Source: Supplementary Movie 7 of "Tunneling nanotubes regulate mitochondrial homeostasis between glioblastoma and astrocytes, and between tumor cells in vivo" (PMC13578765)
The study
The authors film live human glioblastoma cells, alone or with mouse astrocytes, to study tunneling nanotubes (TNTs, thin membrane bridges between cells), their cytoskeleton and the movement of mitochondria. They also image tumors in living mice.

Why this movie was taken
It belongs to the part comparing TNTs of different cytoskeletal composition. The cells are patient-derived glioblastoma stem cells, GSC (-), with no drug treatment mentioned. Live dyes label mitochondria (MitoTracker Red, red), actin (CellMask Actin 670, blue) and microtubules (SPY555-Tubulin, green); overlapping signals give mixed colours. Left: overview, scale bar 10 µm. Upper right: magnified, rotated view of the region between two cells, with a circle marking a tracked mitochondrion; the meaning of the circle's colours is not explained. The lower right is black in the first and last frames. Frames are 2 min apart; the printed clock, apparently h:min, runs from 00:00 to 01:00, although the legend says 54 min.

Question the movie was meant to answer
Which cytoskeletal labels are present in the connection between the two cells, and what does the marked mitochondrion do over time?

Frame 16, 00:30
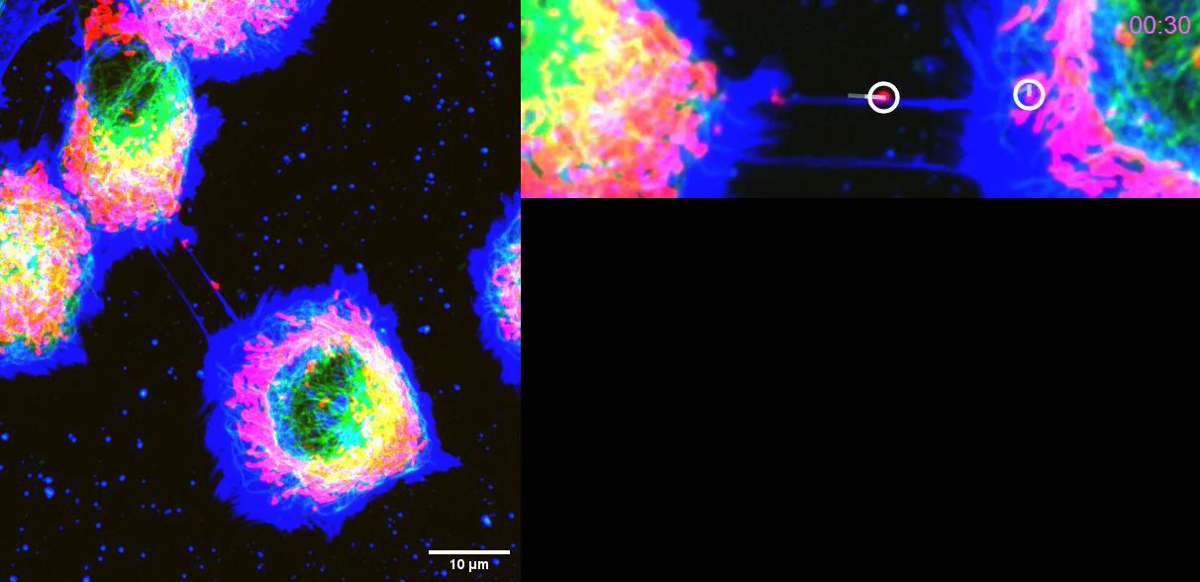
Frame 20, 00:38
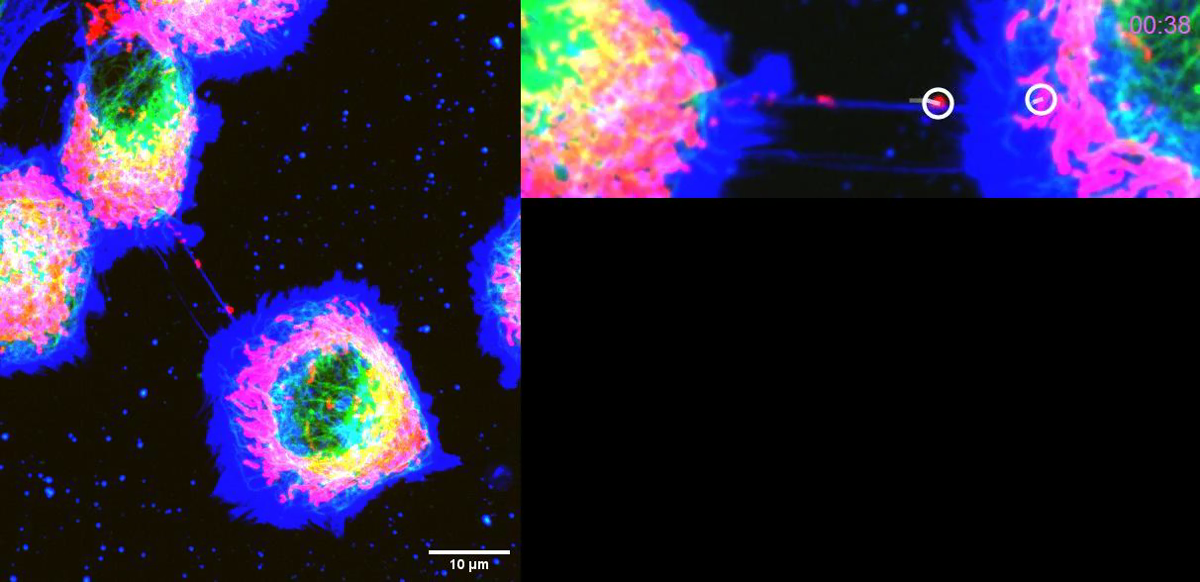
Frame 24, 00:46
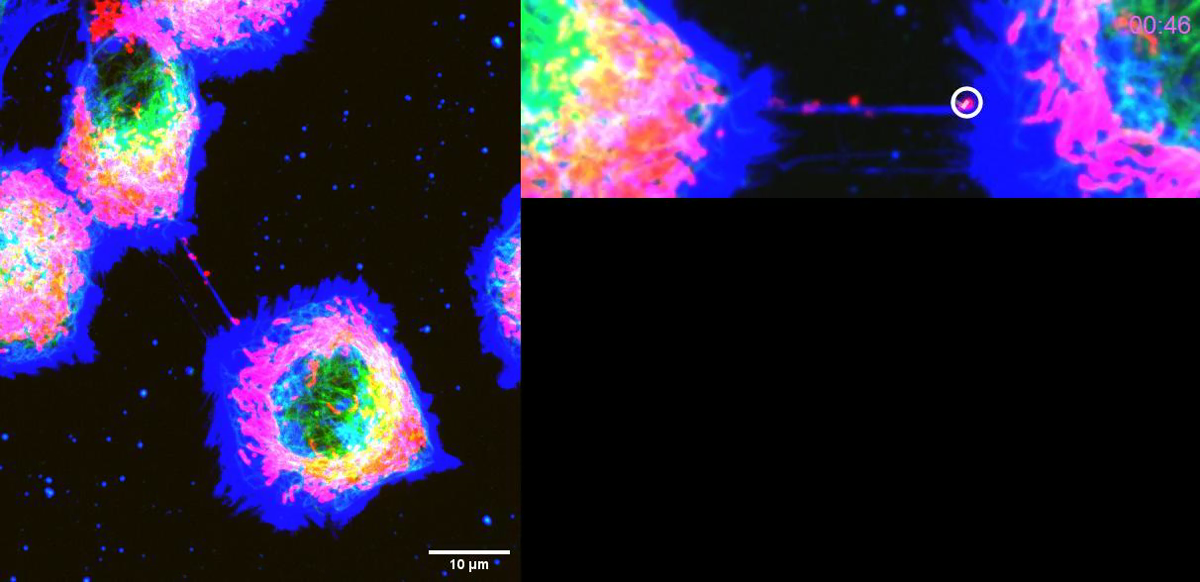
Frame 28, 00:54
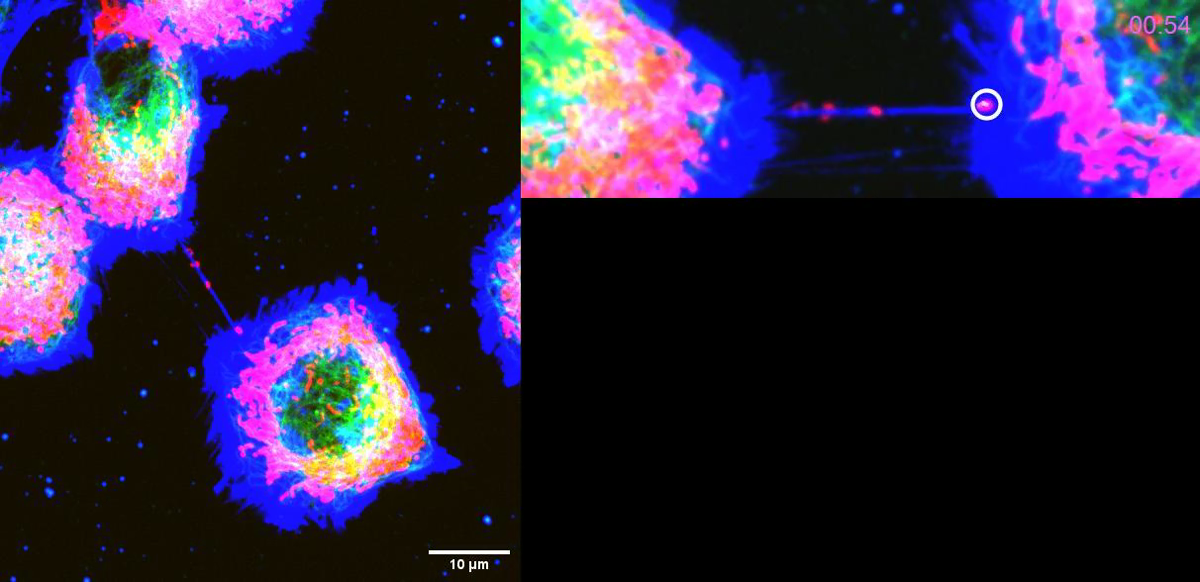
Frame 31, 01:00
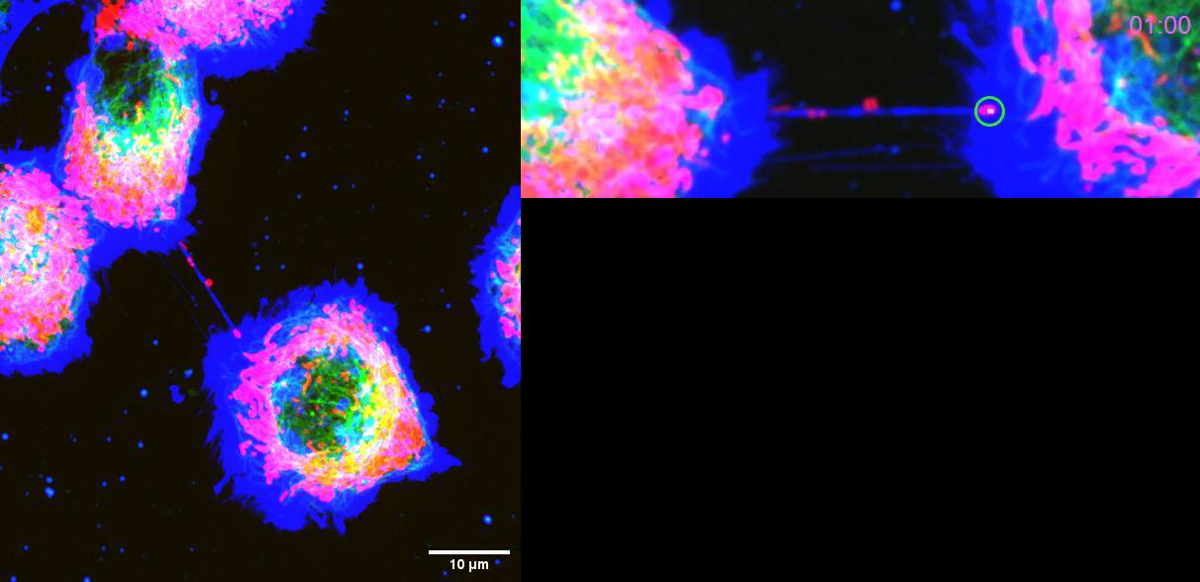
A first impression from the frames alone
The convoy loses its common motion: the front stalls in the receiver's margin while the rear mitochondria slide back to the donor. Seen: after 00:38 the second and third mitochondria slow to 2-3 nm/s while the smaller ones first catch up. By 01:00 the second barely moves, the third is nearly still and the hindmost small one has retreated about 0.9 µm. A bridge that carried cargo one way for about 40 min therefore partly reverses at one end only. Inference: the bridge could contain opposing actin flows, recoil elastically once pulling stops, or hold separate motors on filaments of mixed polarity. Net transfer would then depend on the balance between the two cells rather than on a fixed bridge polarity.

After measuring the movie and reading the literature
Mitochondria in a cell bridge slow, then reverse
In one bridge between two brain-tumour cells, four mitochondria or small groups slowed together, and in the last six to eight minutes the three nearest the sending cell slid back by 0.4 to 1.0 micrometre while the leading one settled just inside the receiving cell.

A chain of mitochondria leaves one glioblastoma stem cell along a thin actin-labelled bridge. Does its front stall and its rear slip back at the end?

The mechanical tests come first, because they limit the claim. Stretching of the whole bridge does not explain the motion: while the bridge lengthened by 6%, the cargo first closed up by 13%, and step by step the two are unrelated. Actin flow could not be measured, as the actin channel has no traceable marks, and polarity and recoil cannot be tested in this file.

The reversal itself is real, in one event. The magnified panel shifts against the substrate, so I measured in the overview, where the background is steady. Three of four objects go back: the hindmost by 1.01 um in 6 min, the pair by 0.87 um, the third by 0.39 um, the last being marginal. The front one gains 0.43 um. The stillest specks wander by 0.015-0.034 um, three others nearer the bridge by 0.06-0.21 um. Movie 10, the same event rendered differently, agrees for the pair and the third.

The first reader's account needs changes. The turn is at about 00:52, and the third mitochondrion surged shortly before. The front one lies 1.2-1.6 um inside the receiver's margin from frame 27. Common motion is not simply lost: speed changes remain correlated (mean r 0.54, p below 0.001), although front against third is weak at 0.23.

Speed is graded by position before and after the turn, but several windows show weak gradients, and after the turn the gradient often depends on the front mitochondrion alone. This leaves a shared drive inside the bridge possible, not shown. The donor margin is nearly still, so simple dragging is unlikely.

The ordinary reading is best. The source paper describes saltatory movement with stops and anterograde, retrograde and static tracks in U251 bridges. Urothelial bridges show mitochondria closing ranks and stalling at the tube end, and lymphoma bridges two-way stop-and-go transport. In Movie 1 several mitochondria briefly turn back together, but the connected cell shifts too. Movies 6 and 8 carry single mitochondria and cannot test this.

The supplementary file list describes complete transfer and no reversal. The main figures could not be opened, so a plot of this event may exist. What remains new is one measured case of a known kind of motion; its cause is untested.

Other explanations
1. A shared drive inside the bridge (cortical or membrane flow, or linked cargo) that reverses at the donor side, about 30%. For: correlated steps; velocity graded by position, rear fastest in f23-26 (r=-0.997) and reversed in f27-31 (r about 1.0). Against: 1 event, 4 objects, windows overlapping and partly chosen afterwards; r falls to -0.65 (f20-23), -0.78 (f24-27) and -0.22 (f24-28); after the turn the gradient often depends on the front mitochondrion, which is already in the receiver (without it the slope is -0.016 in f26-29 and 0.064 in f27-30, but 0.24 in f27-31).
2. Elastic recoil or stretch of the whole bridge, about 5%: contradicted by span against cargo spacing.
3. Donor-edge retraction, about 4%: edge 3.15 to 3.09 um in f27-31, donor mitochondrial front moves forward -0.43 to -0.19 um. Lateral lobe changes not excluded.
4. Opposed actin polarity as a distinct cause, about 3%: no polarity data; only speculation in neuronal TNTs.
5. Registration or crop artefact, about 2%: explains part of the inset shift, not the overview retreat.
6. Light or dye stress, about 1%: not tested.

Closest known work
Nearest: PMC9806176 (opened, keyword passages): urothelial TNT mitochondria move one way and close their spacing while those near the tube end do not move for 1 h. Same: catching up and end-stall. Differs: microtubule-containing TNTs, 10-min frames, no reversal in the passages read.
PMC13578765 (source, opened): retrograde, static and saltatory tracks. Same kind of motion; no collective reversal in the passages read.
PMC11011538 (opened): uni- and bidirectional saltatory transport with stopping phases, kinesin and myosin VI, B-lymphoma TNTs with microtubules.
PMC6341166 (opened): unidirectional mitochondria in neuronal TNTs; opposite polarity in parallel iTNTs only speculated.
PMC13232226 (opened): mixed-polarity microtubules, bidirectional lysosomes.
PMC6334941 (opened): theory of particles in membrane tubes, no cells.
PMC10598779 (opened): the keyword search gave nothing useful.
Left as new: one measured case of several mitochondria in a bridge without visible microtubule label slowing together and the rear three turning back.

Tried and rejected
Inset tracking: crop moves. Whole-bridge stretching, my first favourite: cargo spacing and bridge span do not change together. Linear velocity gradient as proof: strong in some windows, weak in others; the chance figure of 0.003 for |r|>=0.997 ignores window choice. Side-band donor edge: too noisy. Actin ridge kymograph: no traceable features. First Movie 1 kymograph lost the bridge, redone.

